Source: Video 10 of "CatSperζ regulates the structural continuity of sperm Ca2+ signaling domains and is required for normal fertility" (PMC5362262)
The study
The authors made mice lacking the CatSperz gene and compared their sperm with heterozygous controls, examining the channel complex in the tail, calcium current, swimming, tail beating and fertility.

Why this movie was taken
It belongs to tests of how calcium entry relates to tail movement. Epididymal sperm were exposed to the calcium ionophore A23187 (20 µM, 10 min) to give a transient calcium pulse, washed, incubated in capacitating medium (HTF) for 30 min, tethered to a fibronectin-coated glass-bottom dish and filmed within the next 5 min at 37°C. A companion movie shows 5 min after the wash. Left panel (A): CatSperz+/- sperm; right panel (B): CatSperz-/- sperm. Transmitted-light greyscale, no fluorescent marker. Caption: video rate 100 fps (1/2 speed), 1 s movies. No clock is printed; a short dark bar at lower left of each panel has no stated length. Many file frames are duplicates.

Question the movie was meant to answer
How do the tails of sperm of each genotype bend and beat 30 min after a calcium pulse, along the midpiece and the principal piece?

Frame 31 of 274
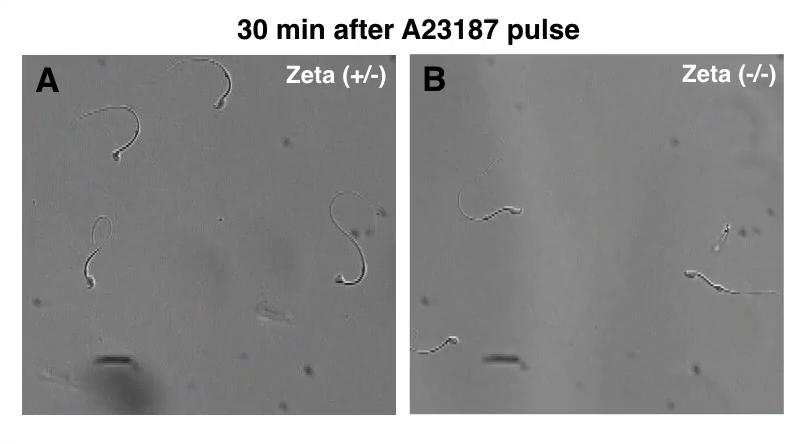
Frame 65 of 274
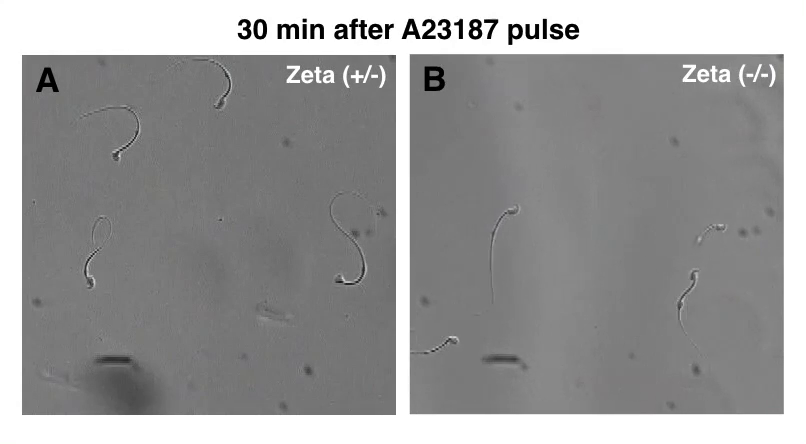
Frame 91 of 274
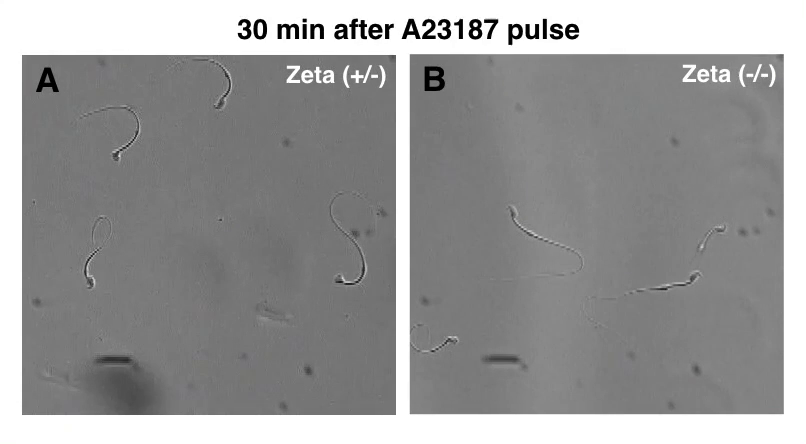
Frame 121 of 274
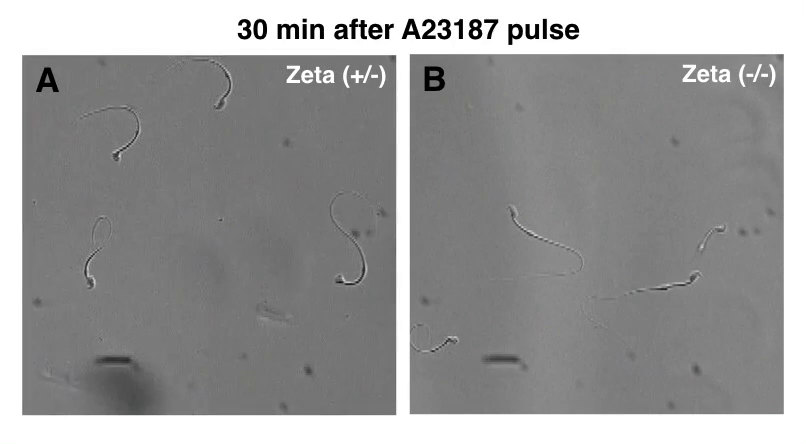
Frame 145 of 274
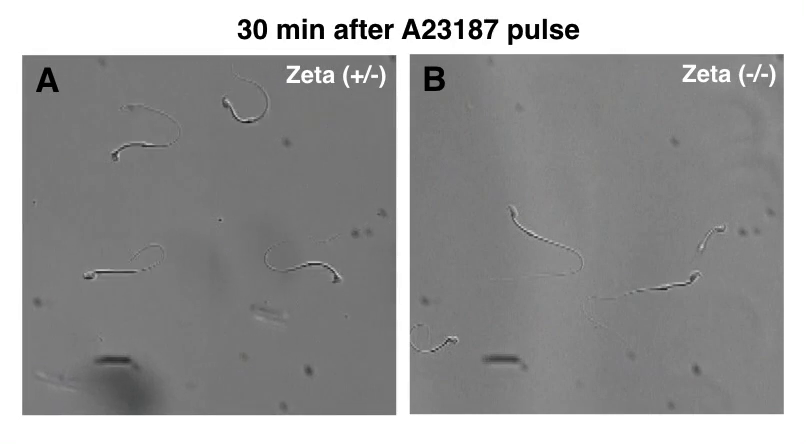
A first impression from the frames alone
The knockout bending deficit is confined to the midpiece, a segment that does not carry CatSper, and is still present 30 min after a calcium load. Seen: both long knockout tails pass deep hooks through the principal piece, but the midpiece changes only among a shallow S, an arch and a near-straight rod (about 55-65° total turning in the notes). All four heterozygous midpieces curl into deep C or U shapes and reverse (about 155-175°). Known: CatSper lies in the principal piece, not the midpiece. Inference: losing CatSperζ weakens bending in the compartment next to the channel, while the channel-bearing compartment still bends deeply. Possible causes are calcium that no longer spreads toward the head, an amplitude control in the midpiece that needs ongoing entry rather than a past load, or a stiffer midpiece. The midpiece is restricted in range, not locked.

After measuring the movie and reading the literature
Mutant sperm midpiece bends less after calcium pulse
Thirty minutes after a brief calcium load, the stretch of tail next to the head swung about half as far in both traceable sperm lacking CatSper-zeta as in four control sperm, while the tail beyond it was much closer to normal; the authors report this themselves.

A mouse sperm tail has a midpiece next to the head and a longer principal piece beyond it; the CatSper calcium channel sits only in the latter. The first reader saw that 30 min after a calcium pulse, sperm without CatSper-zeta bend the principal piece deeply but hardly curl the midpiece.

First, what is missing. Two knockout cells are compared with four controls in one field each, too few to prove a genotype effect (best possible p 0.067). No test of cause is possible here: neither calcium nor stiffness was measured, and no cell was followed before and after the pulse.

The contrast is there. Only frames 31-91 (knockout) and 121-180 (control) move. In tails traced from the head, midpiece direction swings 62 and 79 degrees in 2 of 2 knockout cells and 138-169 degrees in 4 of 4 controls, whichever midpiece window is used.

It is not confined to the midpiece. The next stretch of principal piece swings 0.81-0.85 as far as in controls, and in one window both knockouts lie below all four controls. The deficit is a gradient, strong near the head and weak beyond the annulus. Nor is the knockout midpiece simply straight: its unsigned turning is close to control, and in a third of frames its halves bend opposite ways. The reader's 155-175 degrees is the full back-and-forth swing.

Other movies support a midpiece deficit without ionophore. In Video 7, 3 of 4 knockout cells swing the midpiece 27-53 degrees; the fourth, in 4 mM calcium, reaches 107. In Video 8, 5 of 5 controls swing 130-169, one of them in 0.1 mM calcium. But 3 of those 4 knockout cells already bend the principal piece as much as controls, so I cannot confirm that the pulse loosened it. Five minutes after the wash both genotypes barely move, so Video 9 cannot help.

The authors already report this. Their text says the pulse improved flexibility 'particularly in the principal piece, but the midpiece remained largely inflexible', citing this movie. Figure 6-figure supplement 1 gives overlays and a model of calcium signalling reaching toward the head, and their discussion names calcineurin nulls with inflexible midpieces and mechanical changes. Later work links midpiece flexibility to calcineurin held at mitochondria by SPATA33. What is left is a measured gradient and an opposed-bend pattern in two cells, with cause untested.

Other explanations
1. Sampling or tethering, ~15%. For: 2 KO cells, one field; p cannot fall below 0.067; 1 of 4 Video 7 KO cells bends widely. Against: 3 of 4 Video 7 KO cells repeat it and 5 of 5 Video 8 controls do not.
2. Cause: passively stiff midpiece. Untested. For: small swing around a held bend without ionophore. Against it as a complete, fixed block: both Video 10 KO midpieces bend both ways, and one 4 mM calcium cell reaches 107 deg.
3. Cause: calcium no longer spreading toward the head. Untested; no calcium signal. It is the authors' drawn model. Against simple dependence on external supply: 1 of 1 traced control in 0.1 mM calcium bends fully.
4. Cause: ongoing entry needed rather than a past load. Untested.
5. Beat frequency: KO periods 13 and 5 file frames, controls 7-12; the genotypes do not separate.
6. Roll or projection out of plane: not excluded in 2D, though it should affect the principal piece as well.
7. Retained droplet: a blob near the annulus in the right KO cell; not excluded.

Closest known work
Nearest: PMC5362262 (opened; the source). Same movie, same statement, and largely the same proposed causes. What is left as new is only a measured gradient and an opposed-bend pattern in 2 KO cells.

PMC8536318 (opened): Spata33 and sperm-calcineurin knockouts have an inflexible midpiece; SPATA33 holds calcineurin at midpiece mitochondria. Same phenotype; other genes, no ionophore pulse in the passages read.

PMC5024339 (opened): an A23187 pulse rescues hyperactivation and fertilization in CatSper1-null sperm. Same treatment; other CatSper gene; the passages read do not separate midpiece from principal piece.

PMC10879342: queried, no passage matched, not used. PMC6295793: seen in the listing only, not used.

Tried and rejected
First tracing run returned no output; redone. The top-right control before frame 145 was dropped because its tail leaves the field. Unsigned turning did not clearly separate genotypes; it is reported as evidence against a simple 'less bending' reading. Slower beating rejected. Video 9 cannot test the point. Videos 2 and 3 were too crowded to trace. 'Confined to the midpiece' was rejected: the 40-60 px principal-piece window is also below all four controls. My earlier wording that the distal tail was relieved by the pulse was withdrawn, because Video 7 cells without ionophore already bend there.

